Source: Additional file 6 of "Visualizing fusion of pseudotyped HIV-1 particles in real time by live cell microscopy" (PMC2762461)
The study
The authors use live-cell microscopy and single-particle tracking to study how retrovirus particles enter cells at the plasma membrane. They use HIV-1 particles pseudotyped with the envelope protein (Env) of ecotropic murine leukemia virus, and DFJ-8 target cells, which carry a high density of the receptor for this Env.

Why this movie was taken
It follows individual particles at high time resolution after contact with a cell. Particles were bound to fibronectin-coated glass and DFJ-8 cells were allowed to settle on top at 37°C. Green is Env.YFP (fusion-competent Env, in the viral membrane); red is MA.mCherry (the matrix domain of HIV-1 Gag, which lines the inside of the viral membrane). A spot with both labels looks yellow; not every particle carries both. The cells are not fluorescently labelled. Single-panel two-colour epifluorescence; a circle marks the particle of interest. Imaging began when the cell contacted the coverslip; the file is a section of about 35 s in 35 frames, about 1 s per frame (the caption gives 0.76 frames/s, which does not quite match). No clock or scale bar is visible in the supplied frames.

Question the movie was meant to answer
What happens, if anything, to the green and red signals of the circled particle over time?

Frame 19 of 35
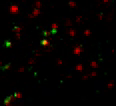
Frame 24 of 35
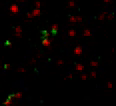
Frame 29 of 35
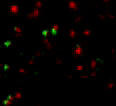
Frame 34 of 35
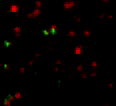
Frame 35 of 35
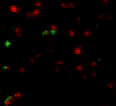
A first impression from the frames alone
Env leaves first, matrix follows in two abrupt drops with a plateau. Seen in the frames: Env.YFP holds to frame 20, falls sharply at 21, partly returns at 25 and is almost gone at 26, when MA.mCherry is still bright. Matrix then halves at 27, persists as a weak remnant to 30 and is nearly absent from 31. The Env-bearing neighbours above keep both labels, so bleaching, a field-wide focus change or removal of a whole particle explains it poorly. Established knowledge: Env in a fused membrane can diffuse into the cell membrane, while matrix is held to membrane by its fatty-acid tail and basic patch. Inference: full fusion, with two matrix pools, one released quickly and one still membrane-bound for about four seconds. Two virions in one diffraction-limited spot, or uptake followed by movement, remain alternatives.

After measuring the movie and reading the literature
Virus coat leaves first, inner layer seconds later
The one circled virus particle loses its green outer-envelope signal and then, within a few seconds, its red inner-layer signal, as the authors already say; whether the red signal pauses between two drops cannot be settled from this single trace.

The tests that would decide the mechanism cannot be run on these files: there is no fusion-defective single-particle movie, no core label, no axial image, and only one vanishing event. What follows is one particle of one circled in this movie.

That particle does lose its envelope signal before its matrix signal. Env.YFP is 4,757 at frame 20, 1,572 at frame 21, 659 at frame 26 and essentially zero from frame 27. Other Env spots fade too but persist. The green return at frame 25 is matched by a threefold flicker of another spot.

MA.mCherry is 4,070 at frame 26, near 1,900 at frames 27-28, 1,400-1,650 at frames 29-30, and then sinks to the clipped background. Unmoved bright MA spots hold. The fall is real and follows Env by a few frames.

The plateau is unsettled. Fits starting at frames 14, 18 or 21 prefer a smooth decay to two steps at all noise levels tried. Fits starting at frame 24 tie, or prefer two steps if noise is low, so the result rests on the slow decline before frame 27. Simulated flat-topped traces are separated correctly (60 of 60, 0 of 60), but a red spot actually seen to split is called two-step only narrowly. Two matrix pools are therefore not needed, but not excluded.

The best reading is fusion with Env dilution, then dispersal of MA; both are inferred. The paper's own control supports the first: 28 separations in 21,054 tracks with competent Env, none in 11,609 with H8R. Against dispersal, 10 of its 15 followable events kept a stable MA spot, so movement out of focus is a strong rival. Two particles in one spot is another: in this field one red spot loses most of its light as a second visibly leaves, though no lasting departing spot is found near the target. The blot shows unprocessed Gag.mCherry beside MA.mCherry, which would allow unequal pools, but in bulk only.

In Additional file 5 Env also goes first; its red spot later dims, broadens and shifts but does not vanish. It does not repeat the two-drop disappearance (0 of 1).

The source legend already says MA disappeared 4 s after Env. The nearest outside paper opened, on foamy virus, reports a minutes-long Env/Gag intermediate, a different thing. What remains as new is a possible step in one trace, unproved.

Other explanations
1. Env lost by fusion, then an intact MA-bearing particle leaves the focal plane (about 22%). For: mobility prevented MA follow-up in 13 of 28 events; in Additional file 5 the red spot broadens and shifts as it dims. Against: the main target moves only about 1 px and does not widen at frame 27 (sigma 1.65 to 1.62). Untested: no z-series.

2. Two or more particles in one spot, lost in turn (about 13%). For: the remnant (1,400-1,900) is near that of single dim spots (2,000-2,400), and 1 red spot in this field, (71,32), falls from about 6,400 to 2,400 as a second spot visibly leaves. Against: no persistent departing spot is found by peak detection in frames 25-33; one near-threshold peak at (52,46) appears in frame 27 only (18, threshold 18). Axial departure would be hidden.

3. Two MA pools in one virion (about 7%). For: visually level frames 27-30; a two-step fit wins or ties if fitting starts at frame 24; both unprocessed Gag.mCherry and MA.mCherry bands are present in the Env.YFP particle preparation (Figure 1), so unequal pools are chemically possible. Against: smooth fits win from frames 14-21; no label separates pools; the blot is bulk, not this virion.

4. Bleaching, focus or display alone (about 3%). Against: other spots hold. It does contribute to the Env fade, the frame-25 flicker and the sharp final loss (clipping).

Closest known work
PMC2762461 (source, opened): same event, Env loss then MA loss 4 s later. Left as new: only the possible level step in MA, which is not established.
PMC7766700 (passages opened; nearest outside paper): foamy virus Gag-eGFP and mCherry-Env, 16 fusion events in 185 tracks; an Env/capsid intermediate of 6-11 min. It follows capsid-associated Gag, not MA, and cites Koch et al.
PMC3739801 (passages opened): lysed single HIV particles lose a Gag-derived content marker fully in one step (74%), partly (15%) or not at all (11%), with partial loss put down to incomplete maturation; a content marker, not MA.
PMC4749635 (passages opened): content release from surface-attached HIV-1, and release without fusion; no MA label in the passages read.
PMC2904772 (abstract in search only): VSV matrix largely stays on endosomal membrane after uncoating.

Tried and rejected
Plateau by model comparison: smooth in 3 of 4 start frames at every noise level; from frame 24 it depends on the noise level, so left open.
Partial Env return at frame 25: matched by another Env spot.
Circle artefact: the ring lies over the green neighbour above, whose sum drops when the circle is removed between frames 13 and 14 (cause inferred); it is absent in frames 20-31.
Green-to-red crosstalk: 4 green-only spots in Additional file 5 have red at 0.06-0.12 of green; too small, and Env was already nearly gone at frame 26.
Lateral departure: no persistent spot, while the same kind of peak detection sees the split at (71,32).
Additional files 2 and 3: too slow.

